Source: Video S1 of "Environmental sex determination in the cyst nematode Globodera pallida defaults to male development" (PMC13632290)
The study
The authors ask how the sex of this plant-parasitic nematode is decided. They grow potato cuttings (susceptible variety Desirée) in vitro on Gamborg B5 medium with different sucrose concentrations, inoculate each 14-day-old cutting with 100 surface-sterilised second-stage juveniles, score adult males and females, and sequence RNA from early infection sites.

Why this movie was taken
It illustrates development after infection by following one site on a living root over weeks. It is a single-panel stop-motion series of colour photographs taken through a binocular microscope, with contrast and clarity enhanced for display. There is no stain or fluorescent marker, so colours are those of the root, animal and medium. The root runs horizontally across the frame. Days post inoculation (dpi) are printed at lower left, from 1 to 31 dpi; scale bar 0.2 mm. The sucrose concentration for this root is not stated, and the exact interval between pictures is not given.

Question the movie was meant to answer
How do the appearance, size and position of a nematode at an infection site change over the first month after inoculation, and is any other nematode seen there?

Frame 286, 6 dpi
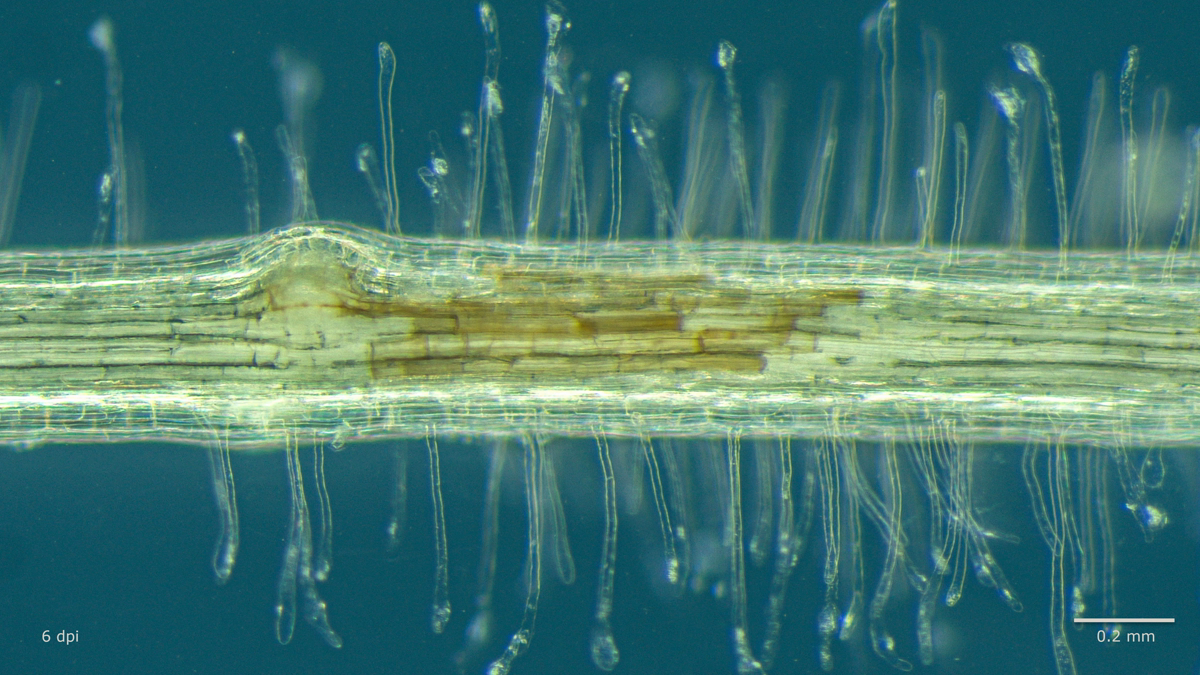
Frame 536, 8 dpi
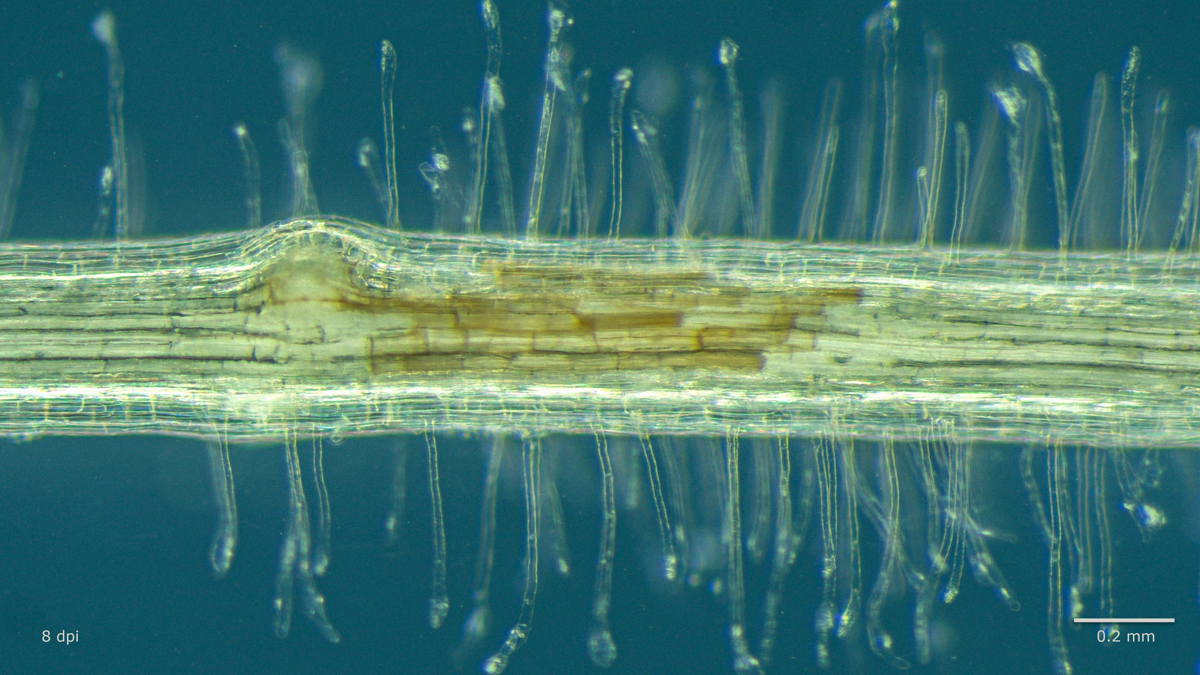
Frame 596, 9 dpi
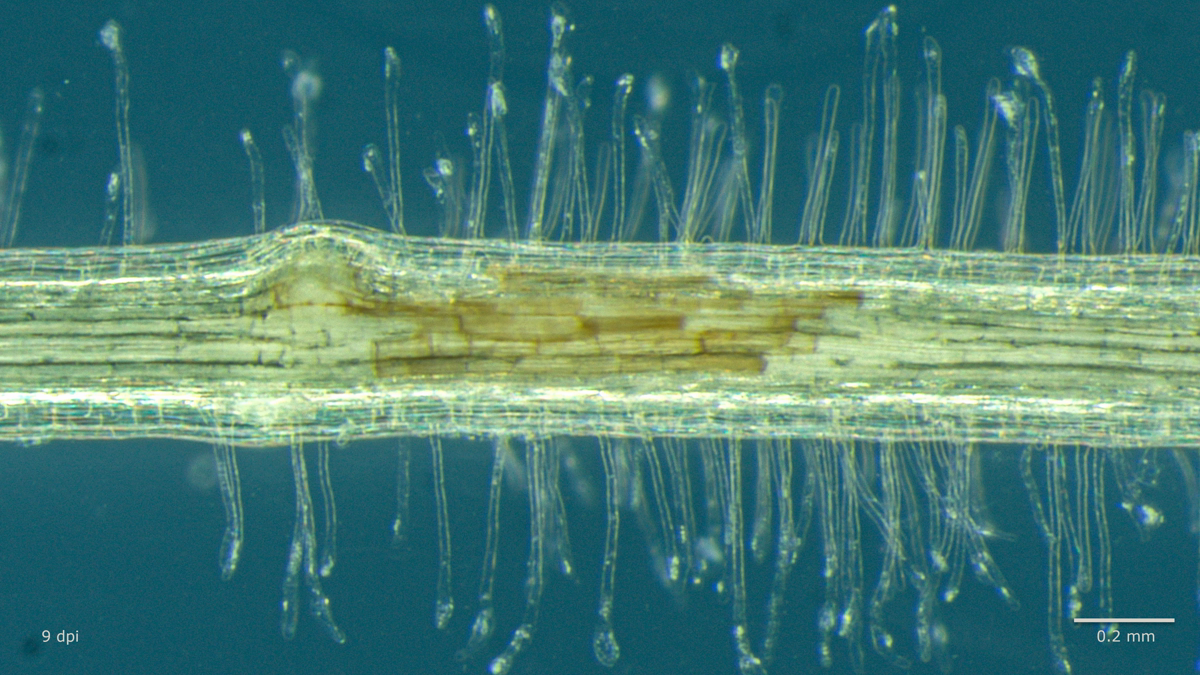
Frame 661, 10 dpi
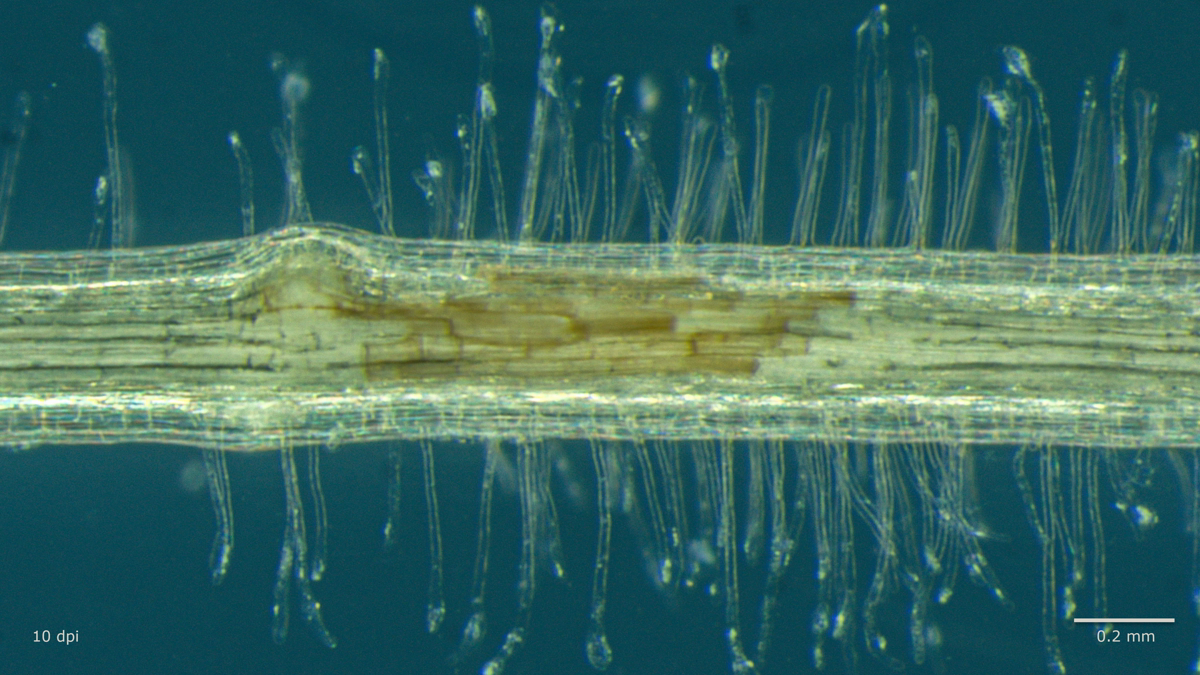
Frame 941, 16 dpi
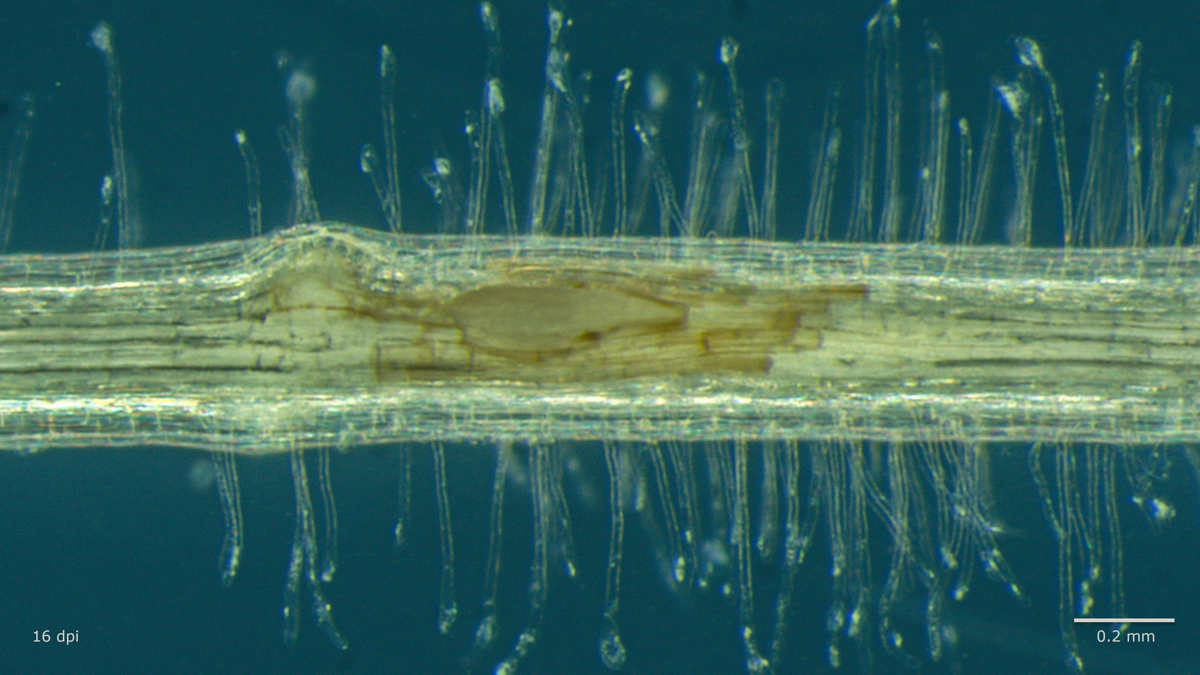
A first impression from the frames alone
A smooth zone that lost its dark longitudinal lines by 3 dpi and later turned yellower may be the visible trace of the feeding site. Seen: at 1-2 dpi dark lines run along the inner files right up to the brown patch. By 3 dpi many are missing or broken in a pale, smooth stretch next to it, roughly a few tenths of a millimetre long, while lines farther away remain. From about 17 dpi the stretch looks more uniformly yellow and translucent, and it stays so to 27 dpi. Established: syncytia form in or beside the vascular cylinder near the head and expand along the root axis. Inference: the lines may be gas-filled intercellular spaces or wall edges, lost as cells swell or spaces flood, so this could be an early outward sign of the syncytium or of tissue around it. The notes call the feeding site hidden throughout. Focus and tone also change, so the identity is unproven.

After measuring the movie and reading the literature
Root tissue clears, then yellows ahead of nematode
At the one infection site filmed, dark lines (possibly air-filled channels) vanished between days 2 and 3 from root tissue at both ends of the wounded patch, but over the following weeks only the end facing the nematode's head turned steadily yellow, which may mark its feeding site.

A cyst nematode's feeding site, the syncytium, lies inside the root and is usually seen by staining or sectioning. The first reader suspected that a smooth stretch beside the browned cells was its outward trace. The film cannot prove this: it is one site on one root, with enhanced photographs, no section, no marker and no wounded uninfected control.

The stretch itself is real. The movie is 22 held photographs. After registering each end, line strength fell by over 30% between 2 and 3 dpi in 4 of 5 blocks next to the patch on the head side, and in none of 7 far blocks. The lines never returned, and sharpness at the root edge held. Frame 169 is still the 2 dpi picture; the change comes near frame 189.

The interpretation needs splitting. The other end of the patch, beside the root bump, lost its lines in the same interval: 4 of 4 near blocks, 0 of 8 far. A syncytium growing from the head does not predict that. Both ends also went on losing lines at a similar pace. The lines may be gas-filled channels between cortical cells that flooded or closed around wounded tissue, but gas was not tested, and the bump may contribute on its own side.

The colour behaves differently. Relative to far tissue in the same photograph, head-side yellowness was about 5 at 6-9 dpi, then 9.6 at 14 and 14.0 at 27 dpi, while the tail side stayed at 3-5. The gain forms a plateau some 0.25-0.3 mm long with an outer edge, not a fade away from brown cells, and its outer limit moved about 0.17 mm between 6 and 27 dpi, mostly after 10 dpi. The female's neck points into it. This fits a syncytium, or tissue over it. Against it, the head-side upper flank yellows a little too, and a thin strip touching brown cells on the tail side gains 3.5, so wound pigment contributes something.

The source passages read describe none of this, nor do Figures S1-S4 or the Additional file 2 figure; main Fig. 1A could not be opened. The nearest known result is PMC12931903, where syncytial borders appear in bright field on living Arabidopsis roots. A visible feeding site is therefore known in kind. What remains new is the order at this potato site: clearing at both ends, then yellowing at one. Sections at 3, 10 and 21 dpi, and wounded uninfected roots, would decide the cause.

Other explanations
A. Line loss itself is the syncytium taking over cortex (Globodera usually starts in inner cortex, PMC3958752). For: right side and place; a further head-side drop at 14-16 dpi (log -0.69). Against: the tail side loses lines at the same time and also keeps losing them later, without yellowing. About 20%. A syncytium reaching both ways is possible but would leave the missing tail-side yellow unexplained.
B. Focus, exposure or enhancement artefact. For: all photos were enhanced; tone drops at 10 dpi; far zones drift a little; sensitivity to the lowest threshold. Against: 0 of 15 far blocks change at 2-3 dpi, sharpness holds, lines do not return, hue is compared within each photo. About 3% for line loss, 7% for yellowing.
C. Wound pigment spreading from browned cells. For: +3.5 b* in the tail-side strip touching brown cells, so some edge colour exists; the upper root flank on the head side also rises (near minus far 1.0 to about 4). Against: head-side gain is a flat plateau about 0.25-0.3 mm long rather than a decay; a* relative to far tissue goes down by 1-2 (greener) while browned cells have higher a* (-11 against -18). About 20%.
D. The bump (present at 1 dpi, perhaps a lateral root) causes the tail-side loss. It cannot explain the head side. About 25% for the tail side; if true, the two-ended argument weakens.
E. Root ageing. Against: far zones keep most lines. Under 5%.

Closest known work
NEAREST: PMC12931903 (opened). Live imaging of H. schachtii in Arabidopsis; syncytial borders first seen in bright field 5-22 h into recording and outlined until 130 h, three replicates. Same: feeding site appears and expands without stain in a living root. Differs: other nematode and host, days not weeks, identified by the nematode head; passages read report no gas-line loss and no yellowing. Left as new: two-ended early line loss, then slow head-side yellowing, in G. pallida on potato, at one site.
PMC3958752 (opened): Globodera usually begins its syncytium in inner cortex or endodermis.
PMC3653032 (opened): G. rostochiensis in tomato and potato hairy roots; necrosis during migration, syncytia shown by GUS.
PMC8625192 (opened): tomato syncytium area assumed about 0.1 mm2 at 7 dpi.
PMC8035638 (opened): potato cyst nematode review, inner-cortex feeding site.
PMC3830496 (opened): flooded air spaces make leaves translucent; same optics, no nematode.
PMC9626588 (abstract only): bacterial water-soaking in leaves.

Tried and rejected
Whole-root registration failed at 28 dpi; the ends were registered separately. My earlier suggestion that later line retreat is special to the head side is withdrawn: the tail side falls as much. The end-finder for the lower lines was unreliable on the left and showed no retreat on the right. Dark-pixel counts at the leftover spots did not show clear shrinkage. Brightening at 3 dpi is +3.4 L* on the head side but only +1.6 on the tail side, weak support for flooding there. Tail-side yellowness divided by lightness rises slightly (1.11 to 1.20, head side 0.96 to 1.42). Ten literature searches found no report of this pair of changes; they match titles and abstracts only, so absence is weak evidence.

